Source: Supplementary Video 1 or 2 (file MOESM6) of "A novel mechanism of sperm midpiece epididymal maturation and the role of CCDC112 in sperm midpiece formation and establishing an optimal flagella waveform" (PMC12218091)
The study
The authors made a Ccdc112 loss-of-function mouse line and compared its sperm with wild-type sperm, including sperm structure, motility, metabolism and fertilization.

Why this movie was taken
It is a representative recording from the high-speed analysis of the tail waveform. One video shows a wild-type (Ccdc112 WT/WT) sperm, the other a Ccdc112 KO/KO sperm; which genotype this file shows is not certain. Motile cauda epididymal sperm, tethered by the head, were filmed in modified TYH medium by dark-field microscopy (20x objective). There is no fluorescent marker: brightness is scattered light. Single grey panel, no labels, printed clock or scale bar. The supplement says the video covers 4.5 s; the methods give 250 frames per second over 1000 frames, which would be 4 s. The file has 1000 frames.

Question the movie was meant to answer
How does the tail move along its length, and how regular is its beating from one cycle to the next?

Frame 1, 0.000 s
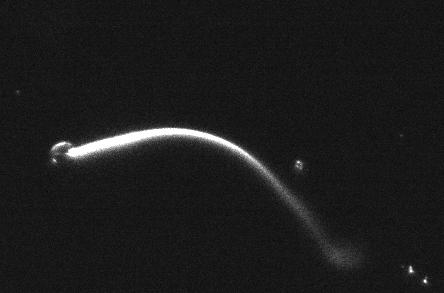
A mouse sperm, held by its head, has its flagellum caught in one broad, smooth bend. Behind the head, the midpiece carries a mitochondrial sheath. Beyond it lie the long principal piece, where a fibrous sheath supports glycolytic enzymes, and a short end piece. Running through the whole tail is the 9+2 axoneme, stiffened by outer dense fibres over much of its length. In mammalian sperm generally, dynein motors use ATP to slide neighbouring doublet microtubules. Because sliding is restrained and motors on opposing sides alternate in activity, it becomes bending that travels toward the tip. Fixing the head lets the experiment ask whether bends form, travel and repeat regularly, and whether losing CCDC112 disturbs this; the genotype here is unknown.

Now the proximal tail is only gently curved, most of the bend lies in the middle, and the distal tail runs fairly straight before a faint hint of opposite curvature near the tip. That fits a long bend with a reverse bend beyond it, but one frame cannot give direction or speed. The proximal tail scatters strongly, as expected where it is thickest, with no clear midpiece boundary. The faint, blurred tip is thinner, and probably also out of focus or moving fast, so its shape is uncertain.

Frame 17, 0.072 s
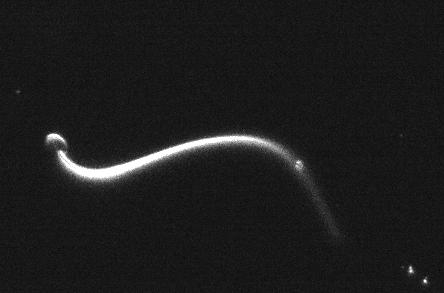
The flagellum is starting a new bend at its base while the earlier one travels toward the tip, which settles the direction of propagation. Within about 14 ms the proximal tail begins curving the opposite way. By 72 ms it holds a deep reverse bend just behind the head, having deepened fastest in the first half of the interval. Dynein activity has probably switched to the opposing doublets near the base, where the reversed sliding builds curvature, while motors farther along still drive the older bend. That bend's crest has moved from mid-tail into the distal half, and the hint of opposite curvature at the tip is gone, as if an earlier bend had run off the end.

The head rocks as the base bends, so the tether acts as a pivot rather than a rigid clamp. The new bend has not yet reversed, so one half-beat probably lasts roughly 70 ms or more. Regularity cannot be judged from less than one cycle.

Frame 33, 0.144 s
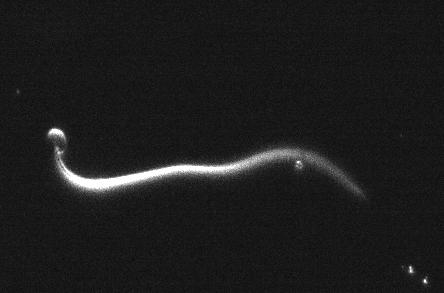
The basal bend now stays in place instead of moving away down the tail. It is still deep just behind the head, slightly deeper than before, with no sign of reversal. The half-beat at the base therefore lasts at least about 130 ms, nearly twice the earlier minimum.

Beyond this held bend, the flagellum is still active. The older bend's crest moves farther toward the tip, and the middle of the tail straightens behind it. Within the last 20 ms or so, the straightened stretch develops a short double curve: a small bend in the older bend's direction, then one in the basal bend's direction. This probably means that dyneins in the principal piece can switch sides locally while the basal motors, or the stiffer structures around them, hold their curvature. Buckling between the held base and moving distal tail, or an out-of-plane bend seen in projection, could also explain it.

One full beat is still incomplete, so this cannot be called irregular or assigned to a genotype.

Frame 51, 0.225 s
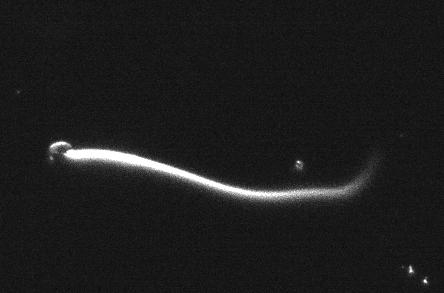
The flagellum has reversed its base again, so one half-beat can now be timed. The bend behind the head stays near its deepest until about 160 ms, then unrolls over roughly 50 ms and passes straight at about 210 ms. By 225 ms the base curves gently the other way and the head has pivoted with it, so basal dynein activity has probably switched back to the first set of doublets. With the first reversal inside the first 10 ms, this half-beat lasts about 205 ms: a fast build-up, a slow further deepening, then a quick release.

The released bend does not slide down the tail as a fixed shape. Its strong curvature stays in about the first sixth of the visible tail. As it unrolls, the stretch beyond it remains nearly straight, yet a bend in the same direction strengthens in mid-tail. Sliding may therefore spread through that stretch with little bending, or start afresh in mid-tail.

The older bend runs off the tip by about 200 ms. Behind it, the small mid-tail bend in the basal direction travels tipward, so it is a propagating bend rather than static buckling or a projection artefact, although buckling could have started it. Regularity still requires further cycles.

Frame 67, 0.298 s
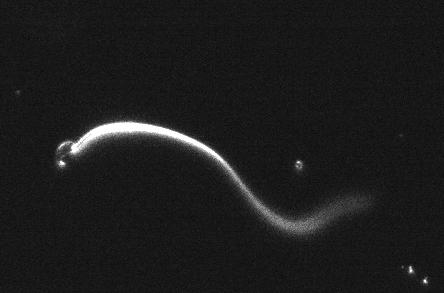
The flagellum is building its second basal bend and passing the previous one toward the tip. The bend behind the head deepens fastest until about 260 ms, then mainly lengthens: its near end stays at the neck while its leading end advances into mid-tail and tightens. Dyneins on the newly active side are probably being recruited farther along the axoneme. The opposite bend ahead of it sharpens and moves into the distal third, confirming a travelling wave. The small tip bend runs off by about 260 ms, and a faint reverse curve follows it, perhaps from passive drag in the thin, defocused tip.

The base has not reversed since about 200 ms. Counting from the reversal near 10 ms, one full beat therefore lasts more than about 290 ms, a basal frequency below about 3.5 Hz, or 4 Hz if the nominal frame rate is used. That is slow, but regularity and genotype remain undetermined.

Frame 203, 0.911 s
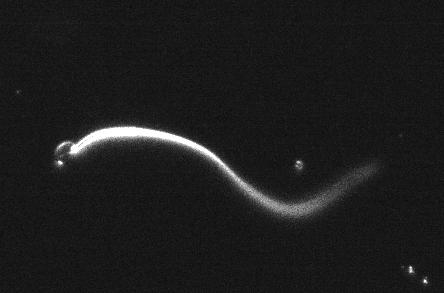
The flagellum is repeating its beat: it has returned almost to its 0.298 s shape, two cycles later. Successive basal reversals are about 300–340 ms apart, roughly 3.2 Hz (3.6 Hz at the nominal frame rate). In the beat ending now, the base reverses near 0.67 s, builds a deep, compact bend at the neck that is deepest near 0.78 s, and passes straight near 0.83 s. The opposite bend then spreads broadly from the neck. The axoneme therefore seems to keep the same alternation of dynein sides and the same unequal bend shapes.

The copies are not exact. The beat before this one brings back the mid-tail double curve, more strongly than the first time. At about 0.47 s, with the neck still deeply bent, two small opposing bends form in mid-tail and travel tipward, leaving the distal tail rippled near 0.55 s. In the latest beat no double curve appears; the neck bend unrolls into one long curve that settles in mid-tail. The compact-bend half-beat also varies, about 205 ms in the rippled beat and 165 ms in this one. Local dynein switching, or buckling that starts a wave, may thus come and go. Genotype remains undetermined.

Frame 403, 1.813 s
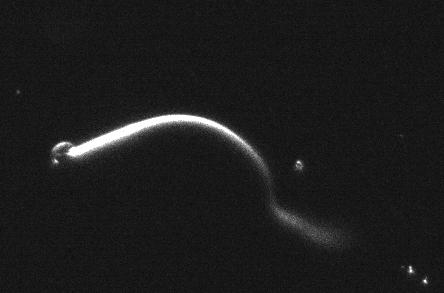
The flagellum is still beating in the same pattern, with no obvious stall, so ATP supply and dynein switching have probably held up. The latest three beats last about 315, 275 and 280 ms (roughly 3.2–3.6 Hz, or 3.6–4.1 Hz at the nominal rate), slightly quicker than the first two. The timing differences lie mainly in the compact bend: a deep one near 1.06 s lasts about 190 ms, a shallower one near 1.34 s about 155 ms, and the latest, released by 1.70 s, about 165 ms. The opposite bend lasts 115–125 ms each time. The switch that ends the compact bend may therefore be the less tightly timed one.

At 1.664 s a second bend in the compact direction is already present in mid-tail while the neck stays bent, with a nearly straight stretch between them. Sliding probably changes side in mid-tail before the base lets go. By 1.777 s the opposite bend arches from the neck; it now sits in mid-tail as the base reverses.

The mid-tail differs at this phase of different beats, flattened at 1.515 s but smoothly arched now. Genotype remains undetermined.

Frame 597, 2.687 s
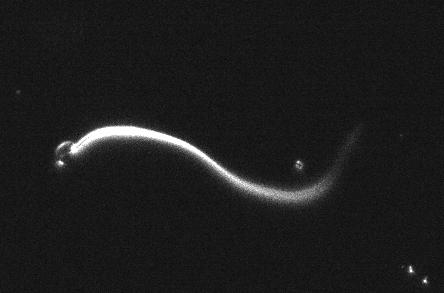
The flagellum keeps its asymmetric beat but makes an unusually deep and long compact bend. Behind the head, this bend builds from 2.11 s, keeps deepening until about 2.27 s and is straight again only at 2.33 s, about 220 ms in all and the strongest neck curvature so far. Dyneins on that side probably kept acting for longer before the switch. The opposite bends around it stay at about 115–120 ms, so the long half-beat lengthens this cycle to roughly 335 ms.

The next cycle is ordinary. The base reverses near 2.446 s, stays deeply bent at the neck through 2.575 s and is straight at 2.62 s, a compact half-beat of about 175 ms; the opposite bend is now deepening. The tail returns almost to its 2.390 s shape by 2.687 s, about 300 ms (3.4 Hz, or 3.8 Hz at the nominal rate). The three cycles between the 1.53 and 2.45 s reversals average about 304 ms, so there is no sustained quickening and no sign of failing ATP supply.

At 2.575 s a mid-tail bend again forms before the neck releases, then merges into one long curve. This supports sliding that changes side in mid-tail ahead of basal release. Genotype remains undetermined.

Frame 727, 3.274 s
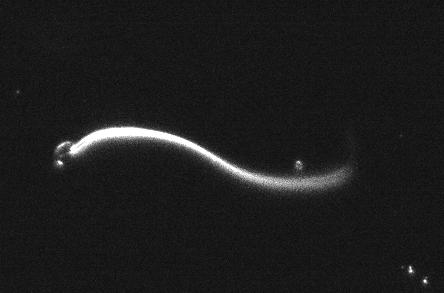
The flagellum holds its rhythm while its compact bends become shallower. It comes back almost to its 2.687 s shape at 2.976 s and again at 3.274 s, so two successive beats last about 290 and 300 ms (3.4 Hz, or 3.8 Hz at the nominal rate). The compact bends near 2.84 and 3.16 s are about a fifth less curved than the strong one near 2.26 s and swing the neck less far, yet they last a usual 170–175 ms. The opposite bend keeps its depth and lasts about 125 ms. Bend depth on one side can therefore change without the beat slowing, which does not suggest failing ATP supply.

In the latest cycle the base reverses near 3.05 s, stays bent through 3.174 s and is straight near 3.216 s. A mid-tail bend precedes release both times, clearly near 2.87 s and more gently near 3.17 s, so the early change of sliding in mid-tail varies in strength.

The opposite bend has two curvature peaks with a flatter stretch between them at 3.012–3.048 s, as at 1.515 s, before rounding into one arch. Sliding may therefore be uneven along the tail in both directions, or drag and passive stiffness may flatten the middle. The distal tail differs among the three matched phases. Genotype remains undetermined.

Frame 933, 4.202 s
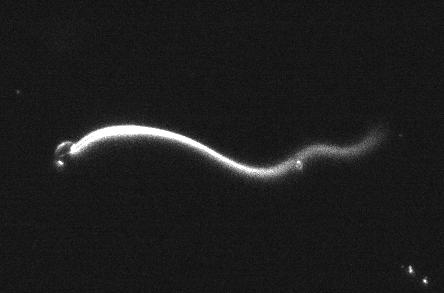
The flagellum keeps its basal rhythm, but its principal piece adds an extra short wave in the latest beat. The proximal tail returns almost to its 3.274 s shape at 3.905 and 4.202 s; three beats fill the whole span, averaging about 310 ms (3.2 Hz, or 3.6 Hz at the nominal rate). One compact bend among them, deepest near 3.76 s, is again deep and long, about 215 ms, and makes a beat of roughly 330 ms. The compact bends on either side of it last about 180 ms and the opposite bends only 115–120 ms.

During that long bend, near 3.75 s, the older bend sharpens into a second crest in mid-tail that moves tipward. In the next beat, while the neck is still bent at 4.07–4.09 s, the principal piece forms a small pair of opposing bends like those seen near 0.14 and 0.47 s. They travel tipward, leaving the distal tail rippled at 4.202 s where it was smoothly curved at 3.905 s.

The latest neck bend passes straight near 4.147 s, after a usual half-beat, so the ripple does not disturb basal timing. Some distal variability therefore probably comes from intermittent local dynein switching, or buckling that starts a wave. Genotype remains undetermined.

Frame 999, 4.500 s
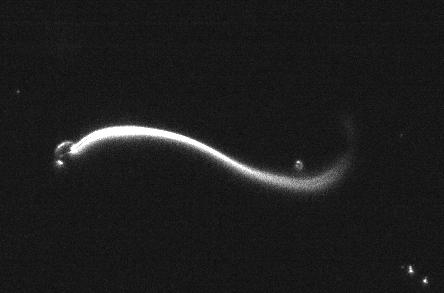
The flagellum completes another beat without the extra distal wave, so the ripple comes and goes while the basal rhythm continues. Its proximal tail returns almost exactly to its 4.202 s shape after about 300 ms (3.4 Hz, or 3.8 Hz at the nominal rate). The base reverses near 4.26 s, bends most deeply near 4.37 s and is straight near 4.44 s, a usual compact half-beat of about 180 ms.

At 4.401 s the mid-tail again bends in the basal direction before the neck has straightened, with only slight opposite curvature between them. This time it grows into one smooth distal bend, and the older bend runs off the tip. A small difference in local dynein switching or buckling probably decides whether that early bend becomes a ripple.

Across the movie the base repeats every 275–340 ms without progressive slowing. The opposite bend lasts close to 120 ms each time, while the compact bend ranges from about 150 to 220 ms and sets most of the timing variation; shape varies more, relative to the bending itself, from mid-tail outward than at the base. That fits sustained dynein switching and enough ATP, neither measured here, but one tethered cell cannot by itself reveal genotype or CCDC112's role.

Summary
The mouse sperm beats by alternating sliding between opposing sides of its axoneme, and the bends pass tipward. Its base reverses without a stall through 4.5 s, every 0.302 s on average (3.3 Hz; 3.7 Hz at the nominal frame rate).

Each cycle pairs two unequal bends. The compact bend lasts about 0.18 s: it builds fast, deepens slowly and unrolls in about 50 ms. Its strong curvature is confined to roughly the first sixth of the visible tail, probably the midpiece. Beyond is a nearly straight stretch, and bending in the same direction reappears from mid-tail and travels on. The opposite bend lasts about 0.12 s and runs from the neck along the tail without such a gap. Other head-tethered mouse sperm also have average curvature of opposite sign in midpiece and principal piece (PMC8159377). Continued beating implies enough ATP and working dynein switching, though neither was measured.

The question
Partly answered. Timing is fairly regular: 14 cycles last 275–340 ms and vary by 6–7%. The opposite half-beat hardly varies (120 ± 6 ms); the compact half-beat does (183 ± 19 ms, s.d.) and accounts for nearly all differences in cycle length. Shape is steady at the base and, relative to the bending there, less repeatable from mid-tail outward. The faint tip and flat projection limit distal readings.

Genotype is not stated. In the paper's companion movie of another tethered sperm, the proximal stretch stays nearly straight and the tail bends sharply at its far end, with cycles varying by about 12–14%. The flexible midpiece region here would fit wild type, but that is a guess from two cells, and CCDC112's role stays open.

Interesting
1. The compact bend's depth and duration vary together (deepest and longest near 2.26 s, 0.22 s; shallow near 1.34 and 2.84 s), while the opposite bend keeps its time. The switch that ends the compact bend may be less tightly set, or the tether may give. The one-sidedness is fairly certain; the cause is not. Test: track curvature and head angle separately in many cells with firmer tethers.

2. In every beat, bending in the compact direction appears in mid-tail about 20–85 ms before the neck passes straight. In three beats (near 0.14, 0.47 and 4.08 s) it comes with a small opposite bend and travels on as a ripple; the 0.14 s one is weak. This suggests local dynein switching or buckling. Sure of the event, unsure of the mechanism. Test: three-dimensional imaging, changed viscosity and elastic modelling.

3. The beat is slow. Cauda mouse sperm went from about 2.7 to 9 Hz with bicarbonate (PMC2991337), so this cell may be weakly stimulated. Yet tethered mouse sperm in a modified TYH listing no bicarbonate averaged about 7 Hz (PMC8159377), so temperature, genotype or the movie's time base could also contribute. Test: add bicarbonate or a cAMP analogue to both genotypes with a verified frame rate.

